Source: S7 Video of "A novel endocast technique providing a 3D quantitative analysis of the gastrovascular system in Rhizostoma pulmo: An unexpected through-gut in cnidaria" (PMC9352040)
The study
The authors describe the canals of the umbrella, oral arms and scapulae using resin casts, X-ray microtomography and dye injection, and follow the movement of fluid in living animals and freshly cut parts.

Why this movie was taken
It belongs to the tests of circulation in the oral arms. It shows a living oral arm cut from the animal, the same sample as in S6 Video, where neutral red was released on the cut surface; the red colour is therefore probably that dye, not a genetic marker. In S6 Video the cut is at the top, the internal wing on the left and the external wings on the right; whether this view is oriented the same way is not stated. Particles present in the water serve as tracers. Single view, apparently filmed with a camera on a stereomicroscope. No clock or scale bar is visible in the supplied frames; frame interval and playback speed are not given.

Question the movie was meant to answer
Do particles move inside the canals of the oral arm, and if so, where and in which direction?

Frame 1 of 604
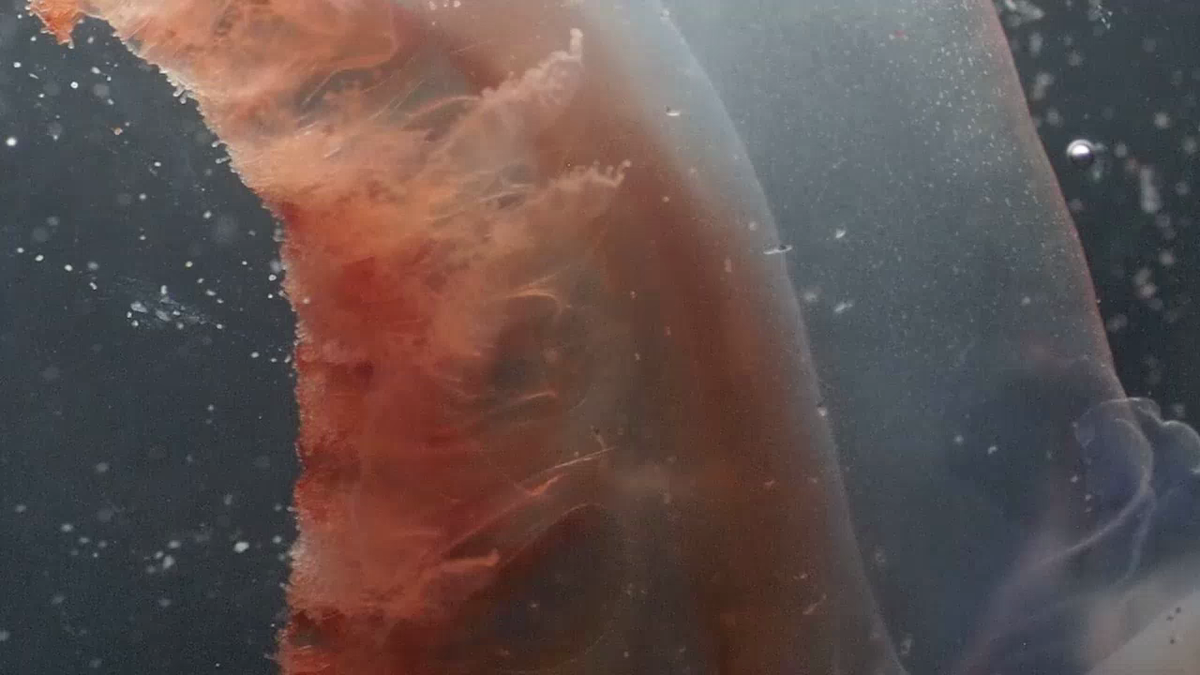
The oral arm of *Rhizostoma* is a feeding organ built on a thick, transparent slab of mesoglea, a gel that stiffens the arm. Its wings end in frilled margins, where rhizostome jellyfish have many small openings instead of one central mouth. Fine canals from these openings join larger canals connected to the stomach. In *R. pulmo* the arm canal is reported to be split lengthwise into hemi-canals, with inward flow in the inner part and outward flow in the outer part, driven by ciliated gastrodermal cells, so some openings would take water in and others let it out [PMC12617847]. Cutting the arm free removes the swimming bell's pumping, so sustained directed flow inside a canal would point to the lining itself, provided that leakage from the cut and drift of the bath can be excluded.

At this moment the frilled margin and the folded tissue behind it hold most of the neutral red, with strands running inward from the edge and a broad stained band bordering the clear mesoglea. The strands are probably small branch canals or folds between them, and the band may contain a larger canal, though stain alone does not prove an open lumen. The mesoglea is almost unstained, so dye has not spread evenly through the gel. Tracer particles crowd the water beside the frill, where mouths could take them in or expel them. One frame cannot show whether, or which way, canal fluid is moving.

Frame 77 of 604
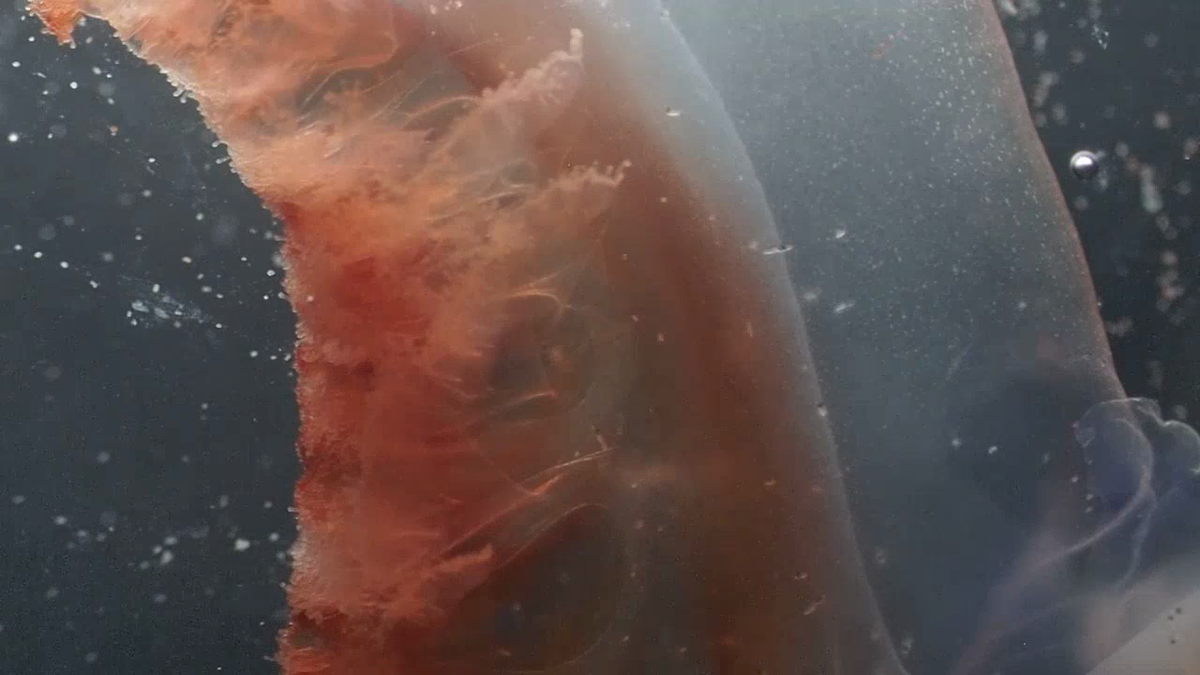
Fluid inside the cut arm is moving in two opposite streams, one on either side of the most heavily stained strip of the band. About ten small particles on the side facing the mesoglea travel along the border in the bubble's direction, the fastest covering roughly four times its distance. On the side facing the frill, a similar number run the other way. Water lying over the arm could carry specks, but a single bath current could not carry neighbouring rows in opposite directions along the arm's curve. The simplest reading is flow in two parallel channels, although no canal wall is visible.

Muscle is not squeezing this fluid along: the frill and most folds hold still, and only one fringed fold tip near the lower frill begins to draw back slightly. With the bell gone, the flagellated canal lining is the likely driver, but it is not seen here.

A few other specks move obliquely from the inner stream toward the frill, either in a side branch or in water above. Most specks over the mesoglea stay fixed, so they are embedded in the gel or stuck to it. Beside the frill most particles barely change place, and neutral red has not advanced into the gel.

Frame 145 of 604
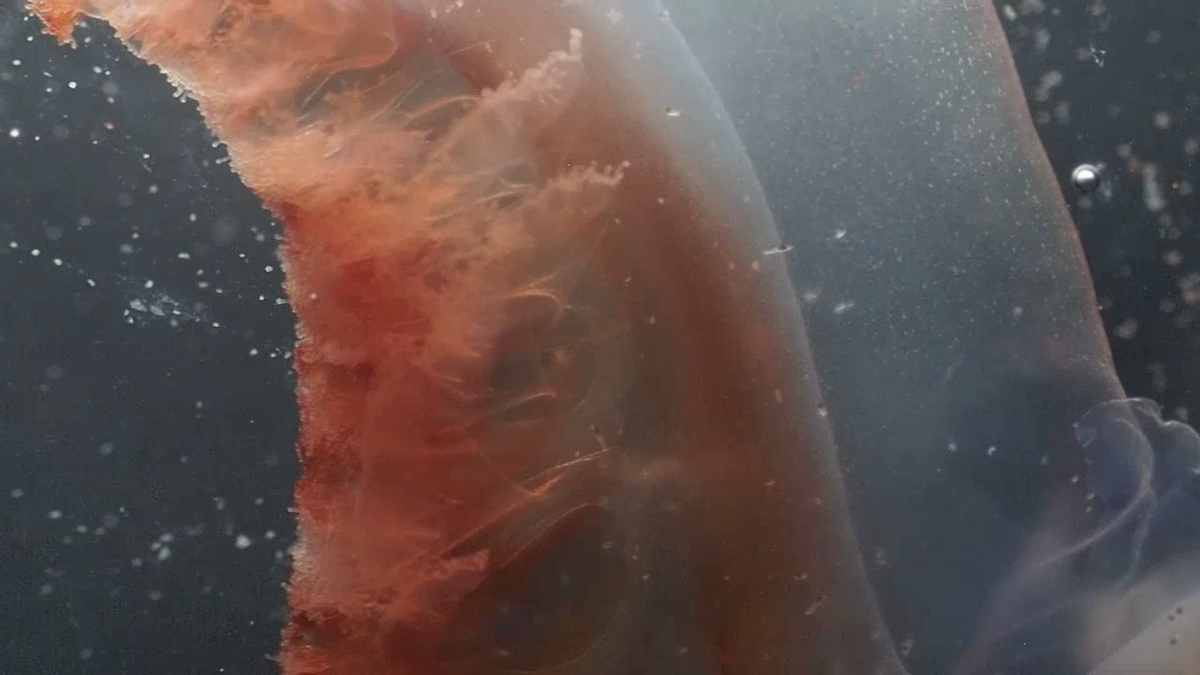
The two-way traffic continues without a pause, as a steadily working canal lining would produce. Along the mesoglea side of the stained band, every particle that can be followed still moves in the bubble's direction, the fastest at more than four times its speed. Along the frill side particles run the opposite way, and the fastest is about eight times as quick as the bubble. Neighbours in one stream differ several-fold in speed, as expected if those near the middle of a channel move faster than those near its wall, though their depth cannot be read here.

The arm shows no rhythmic squeezing. The fold tip near the lower frill keeps drawing back slowly, but far too gradually and locally to pump either stream. Neutral red has not spread into the mesoglea.

Outside the smooth flank, the bubble and a small sharp particle slide along the arm while blurred particles barely move that way, so the bath is layered. A reddish speck crossing the mesoglea obliquely probably rides in water above it, since most specks there stay fixed. Beside the frill, most particles close to the margin barely move; the few that do mainly drift away from its lower part, which could be outflow or a bath current.

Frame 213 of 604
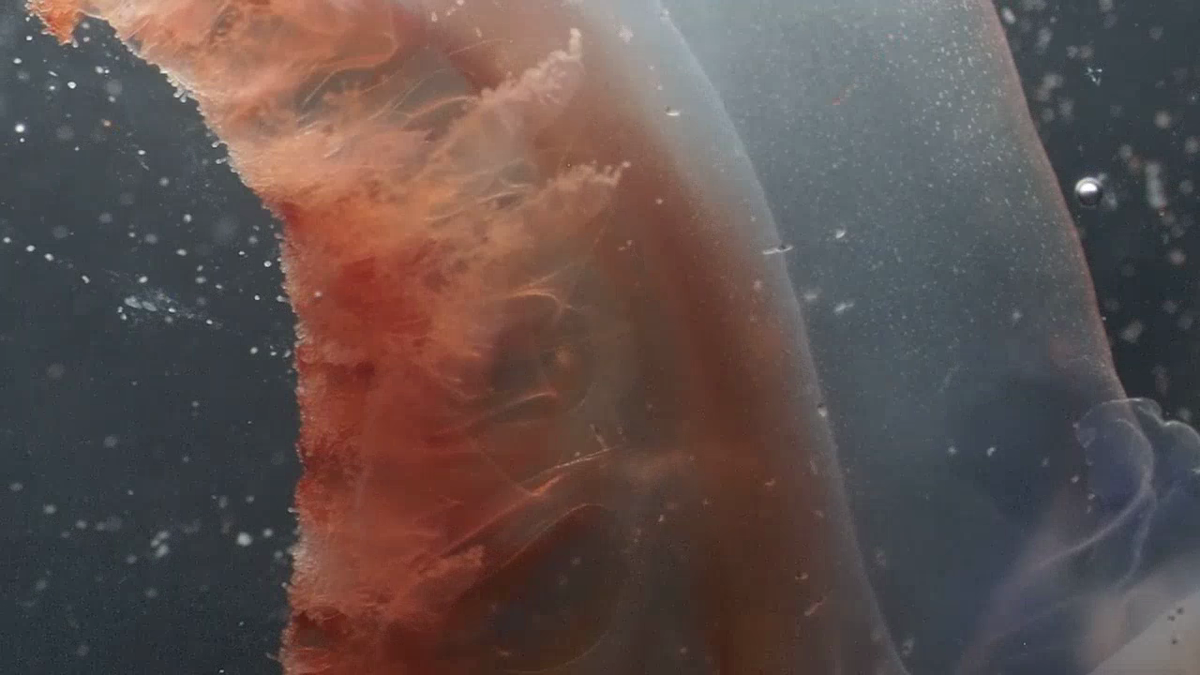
The inner stream speeds up in its stretch opposite the upper folds, where its fastest particles go more than ten times as fast as the bubble and against it. Others entering the same stream from farther along the arm are slower, at roughly five times the bubble's speed. The fluid is therefore either squeezed through a narrower or shallower passage there, or the particles change depth; the lumen itself is not visible. At least a dozen particles follow this stream and a similar number follow the outer one along the mesoglea, still in opposite directions. No sudden start, stop or reversal shows in either, which favours continuous beating of the lining over muscular pulses.

The frill and most folds keep their place, and the stained band keeps its boundary with the clear gel. The fringed fold tip near the lower frill continues its slow withdrawal.

In the bath beyond the smooth flank, the bubble advances at a nearly even pace and two small sharp particles go the same way faster, while a blurred clump edges slightly away from the arm. Close to the lower frill only a few particles move, all away from the margin; near the upper frill there is no common direction. The margin as a whole is therefore not drawing particles in.

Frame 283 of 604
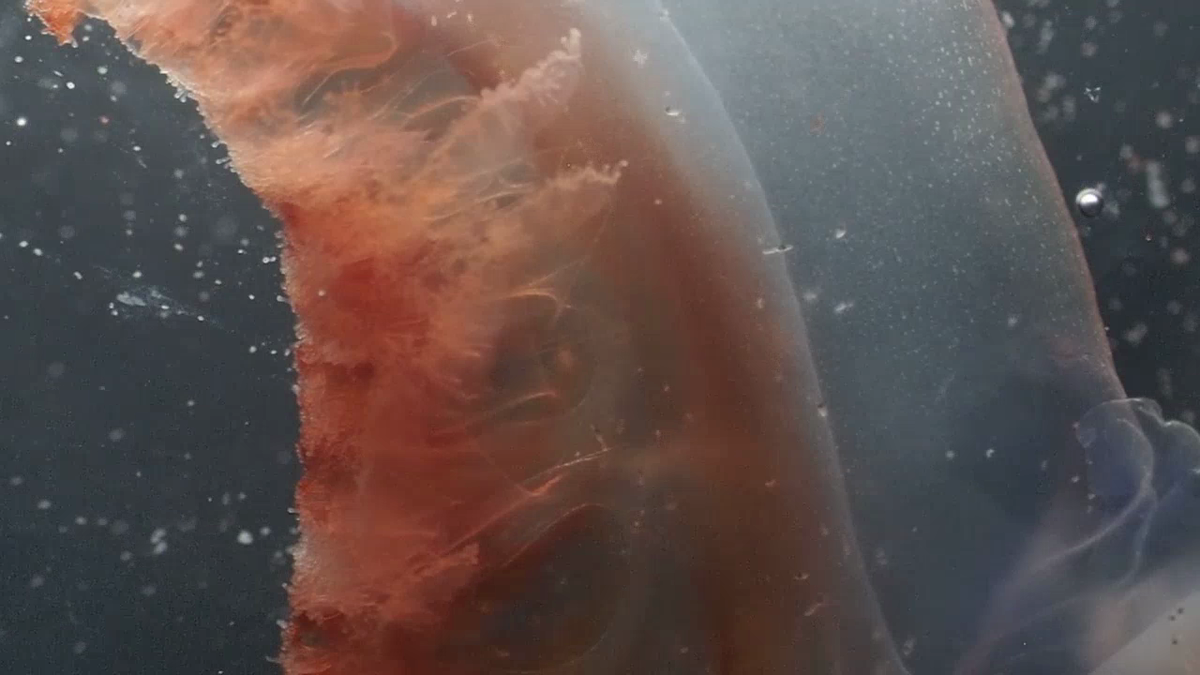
The two internal streams keep running in opposite directions, and the movement in the water above the arm can now be told apart from them. Particles on the mesoglea side of the stained band bend with the border and travel in the bubble's direction, up to several times faster. Those on the frill side run the other way, and one slows to about a third of its earlier speed as it passes the folds before the faster stretch ahead. Another particle already in that stretch goes more than ten times as fast as the bubble. Speed therefore depends on place along the channel, as it would where a canal changes width, rather than rising and falling everywhere at once as it would under muscular pumping.

The reddish speck over the mesoglea takes a different course, slanting across the gel where no channel is visible while most specks around it stay fixed. It most simply rides in bath water above the arm.

Beyond the smooth flank, one sharp particle moves along the arm and inward while blurred neighbours edge outward, so the bath is layered. The lower fold tip has drawn back further, but the frill and stain boundary hold. Particles beside the lower frill still move away more often than toward it.

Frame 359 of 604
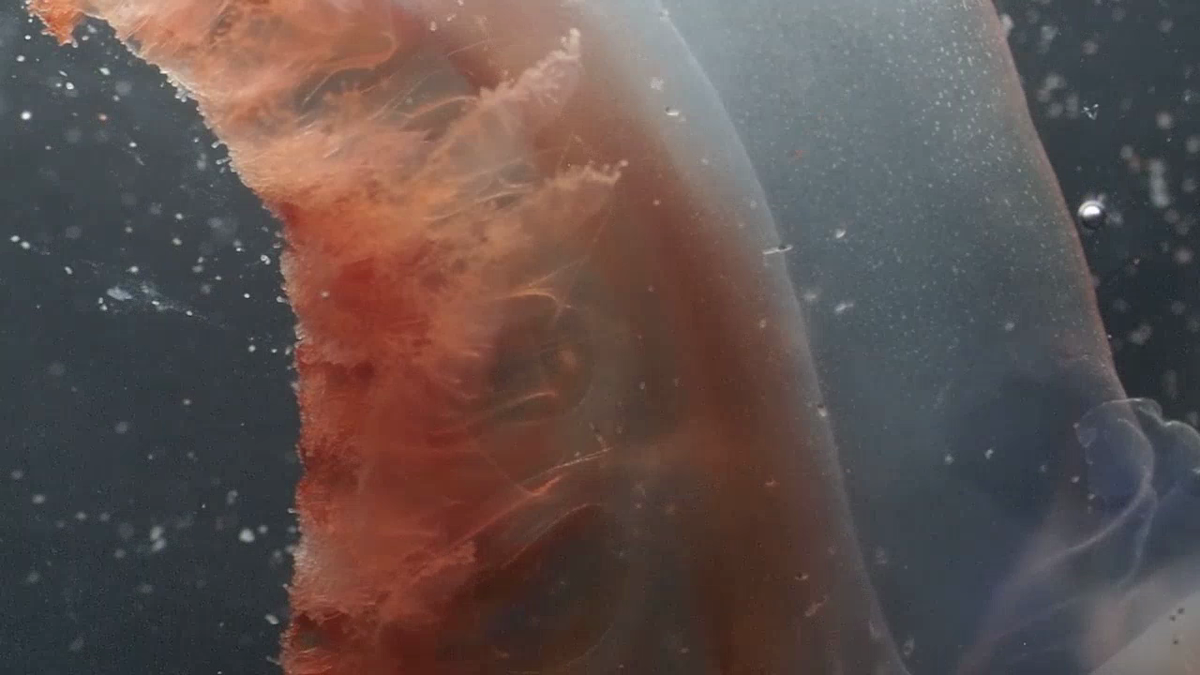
Inside the arm, the inner stream shows its uneven course clearly. Two particles creep through the slow stretch beside the folds, while a third leaves it and accelerates to more than ten times the bubble's speed. All go against the bubble. The outer stream along the mesoglea runs with the bubble at a steadier pace, and the fleck that caught attention at the pale border is one of about a dozen particles moving there together. A row of particles keeping to one curved path is stronger evidence for a canal than a lone fleck would be, even though no wall is seen.

The reddish speck still moves obliquely across the mesoglea at nearly three times the bubble's speed. A sharp particle outside the smooth flank follows a similar slant somewhat more slowly. Both probably lie in water above or beside the arm, since a gel offers no such path.

The frill holds its place and the dye stays out of the gel. The fringed fold tip near the lower frill has now withdrawn clearly from its starting place, slowly and without rhythm. The wispy clump beside the frill drifts away from the margin, and most of the particles that move near the lower frill go the same way, but a bath current could explain this.

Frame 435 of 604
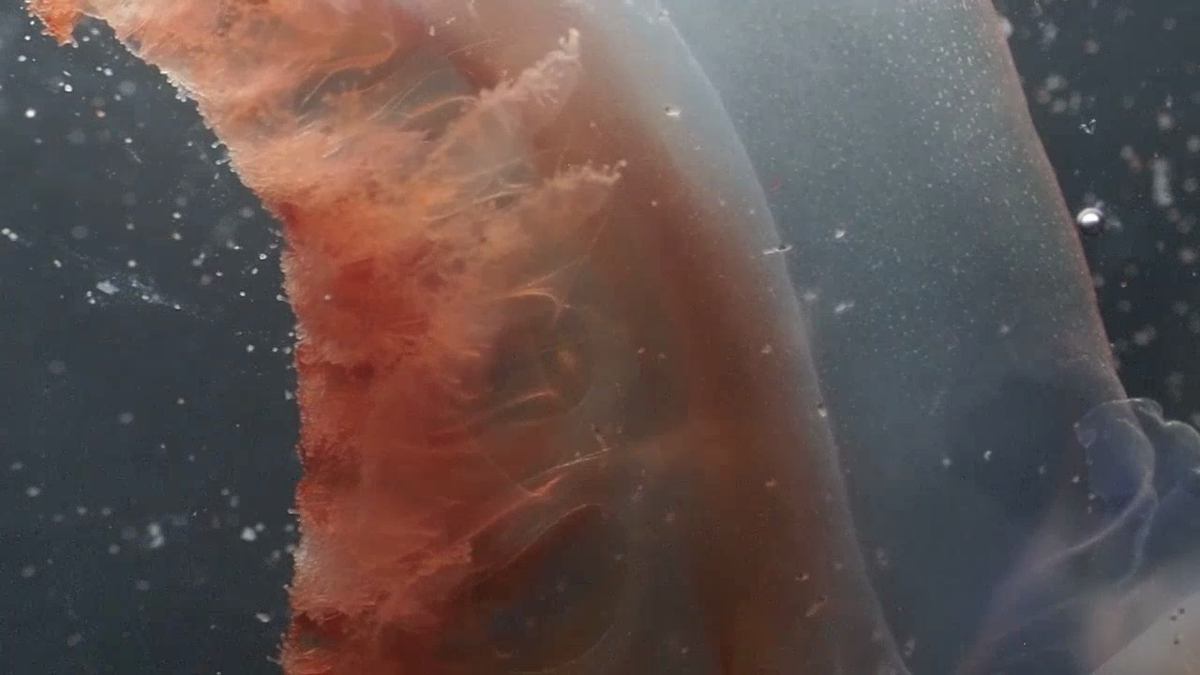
One particle now travels the last visible part of the inner stream at its fastest, more than twenty times the bubble's present speed, and heads past the upper folds. Behind it, others are still working through the slow stretch in the same direction. The stream along the mesoglea continues the opposite way, with about a dozen particles in view. The bubble has slowed to about half its earlier pace, but the inner stream has not slowed with it. Internal transport is therefore not simply following the water beside the smooth flank, as expected if the canal lining drives it.

The reddish speck has come close to the edge of the stained band without being turned by anything in the gel, which supports its place in water above the arm. The V-shaped particle outside the flank goes the same way as the bubble about three times faster, so the bath remains layered.

Beside the frill, the wispy clump keeps edging away at a slow, steady rate. Most particles close to the mouths hardly move, but those that do near the lower frill also go away from it. Outflow through mouths is possible, though a bath current would look the same. The lower fold tip keeps withdrawing, more slowly than before; the rest of the tissue holds.

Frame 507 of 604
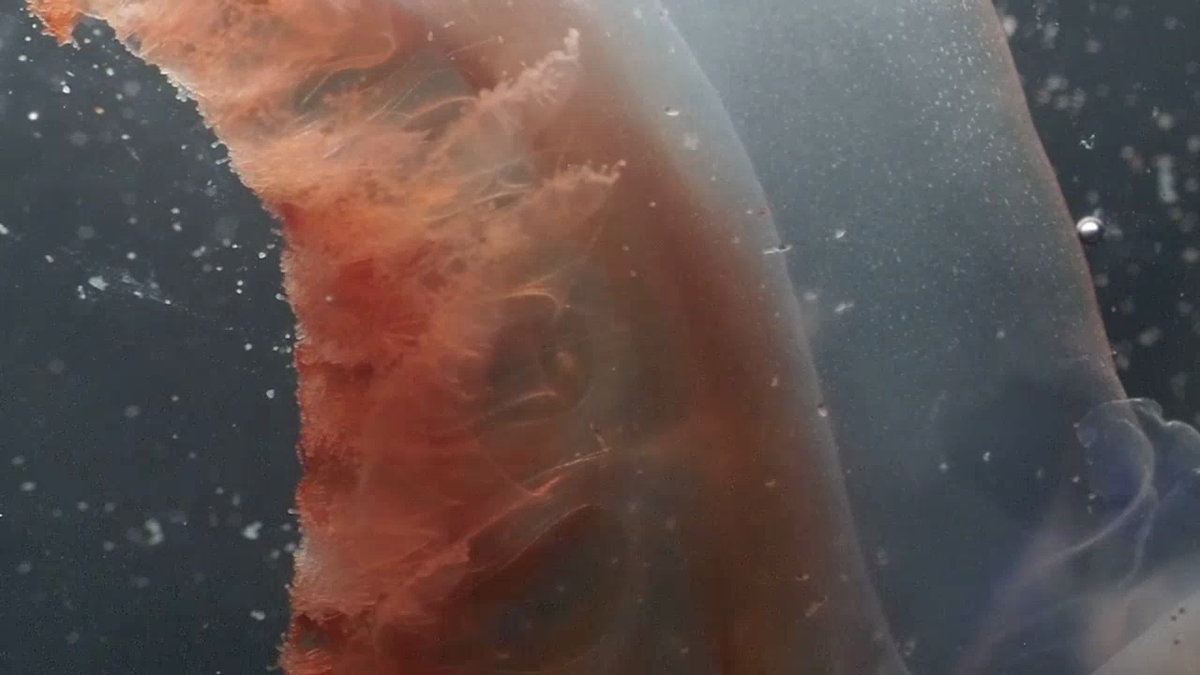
The water above the arm and the fluid within it now show different paths at almost the same place. The reddish speck reaches the edge of the stained band on its slanting course, leaning toward the frill. Particles of the outer stream there bend along the border and lean the other way. They must lie at different depths, so the outer stream is not simply the overlying bath current.

Several particles have left the slow stretch of the inner stream and are accelerating one after another, against the bubble and the outer stream. Each gains speed at much the same position, although they arrive at different times. That fits a steady flow through a channel of changing shape better than pulses of contraction.

Beyond the flank, the bubble now just overlaps the edge of the mesoglea instead of following its slant. The V-shaped particle moves at about twice its speed, and this disregard for the arm's outline makes cilia on the smooth flank a weak explanation for the bath flow. The wispy clump beside the frill moves slightly farther away. Particles near the mouths mostly hardly shift, and the few that move beside the lower frill mainly go outward. The lower fold tip has almost stopped withdrawing.

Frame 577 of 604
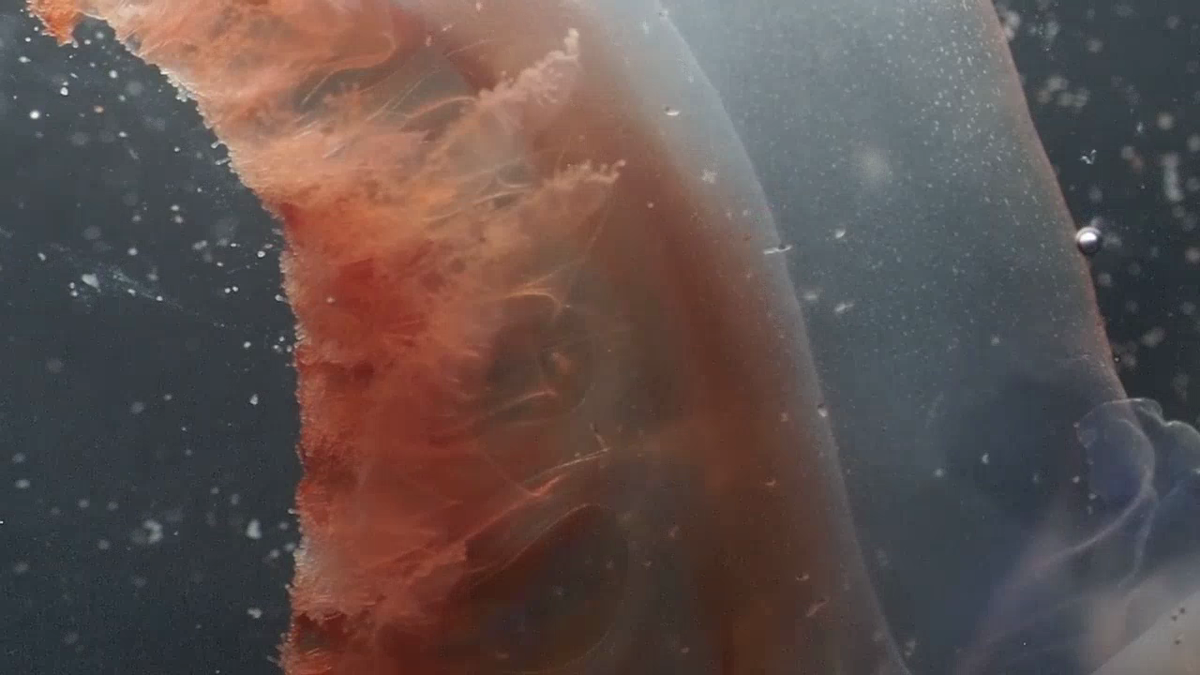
A blurred object over the mesoglea makes the first abrupt move seen here. It hovers beside the edge of the stained band, then covers a long stretch of the arm in several quick hops separated by a pause, mainly against the bubble's direction. After a brief overshoot it drifts slowly outward. Hops with pauses suggest a small swimming animal, although its identity cannot be resolved. A pulse in a canal is unlikely: the path has no visible channel, nothing contracts, and particles in neither stream jump with it.

The two internal streams run on undisturbed. Particles on the mesoglea side move with the bubble, up to about four times faster, and a large star-shaped fleck is easily followed among them. Those on the frill side run the opposite way, the last of the accelerating group more than ten times as fast as the bubble. The reddish speck passes over the band's edge at a slant, apart from the stream beneath or above it.

The V-shaped particle moves only slightly faster than the bubble now, so the bath stays layered and uneven. The wispy clump edges farther from the frill while most particles near the mouths barely shift. Neutral red has not advanced into the gel.

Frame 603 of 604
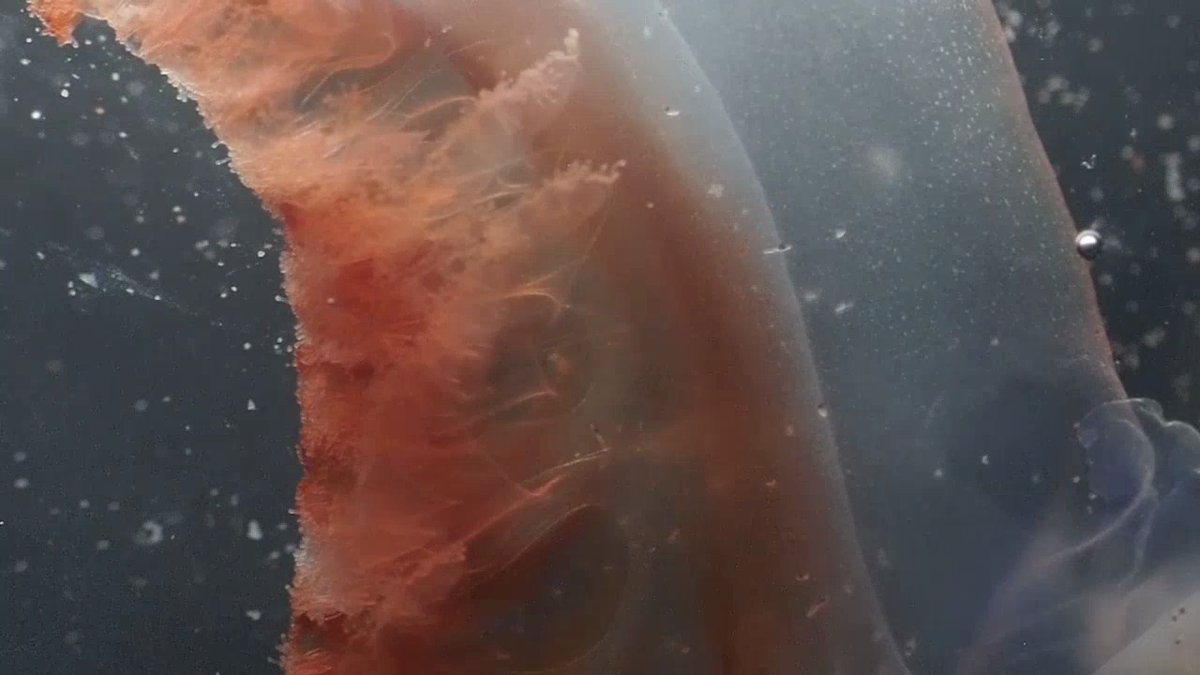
The cut arm ends the movie with its two internal streams still running. The star-shaped fleck on the mesoglea side of the stained band travels with the bubble at roughly four times its speed, its path leaning outward as the border does, and about ten other particles move with it. On the frill side fewer particles are in view, but they run the opposite way, the quickest at more than ten times the bubble's speed. Opposed streams side by side, each following the arm's curve, are hard to explain by bath water and fit paired canals kept moving by their lining. The walls and the flagella themselves remain unseen.

The reddish speck now lies over the band, having crossed its edge at a slant that the outer stream does not share. The blurred object over the mesoglea drifts outward without another dart, so its hops are still best explained by a small swimmer.

The frill is as still as it began and shows no contraction, and the lower fold tip has stopped moving noticeably. Beside the mouths, particles show no consistent entry or exit in this short stretch. Overall, sustained transport inside the arm is well supported, while exchange with the surrounding water through the mouths is not.

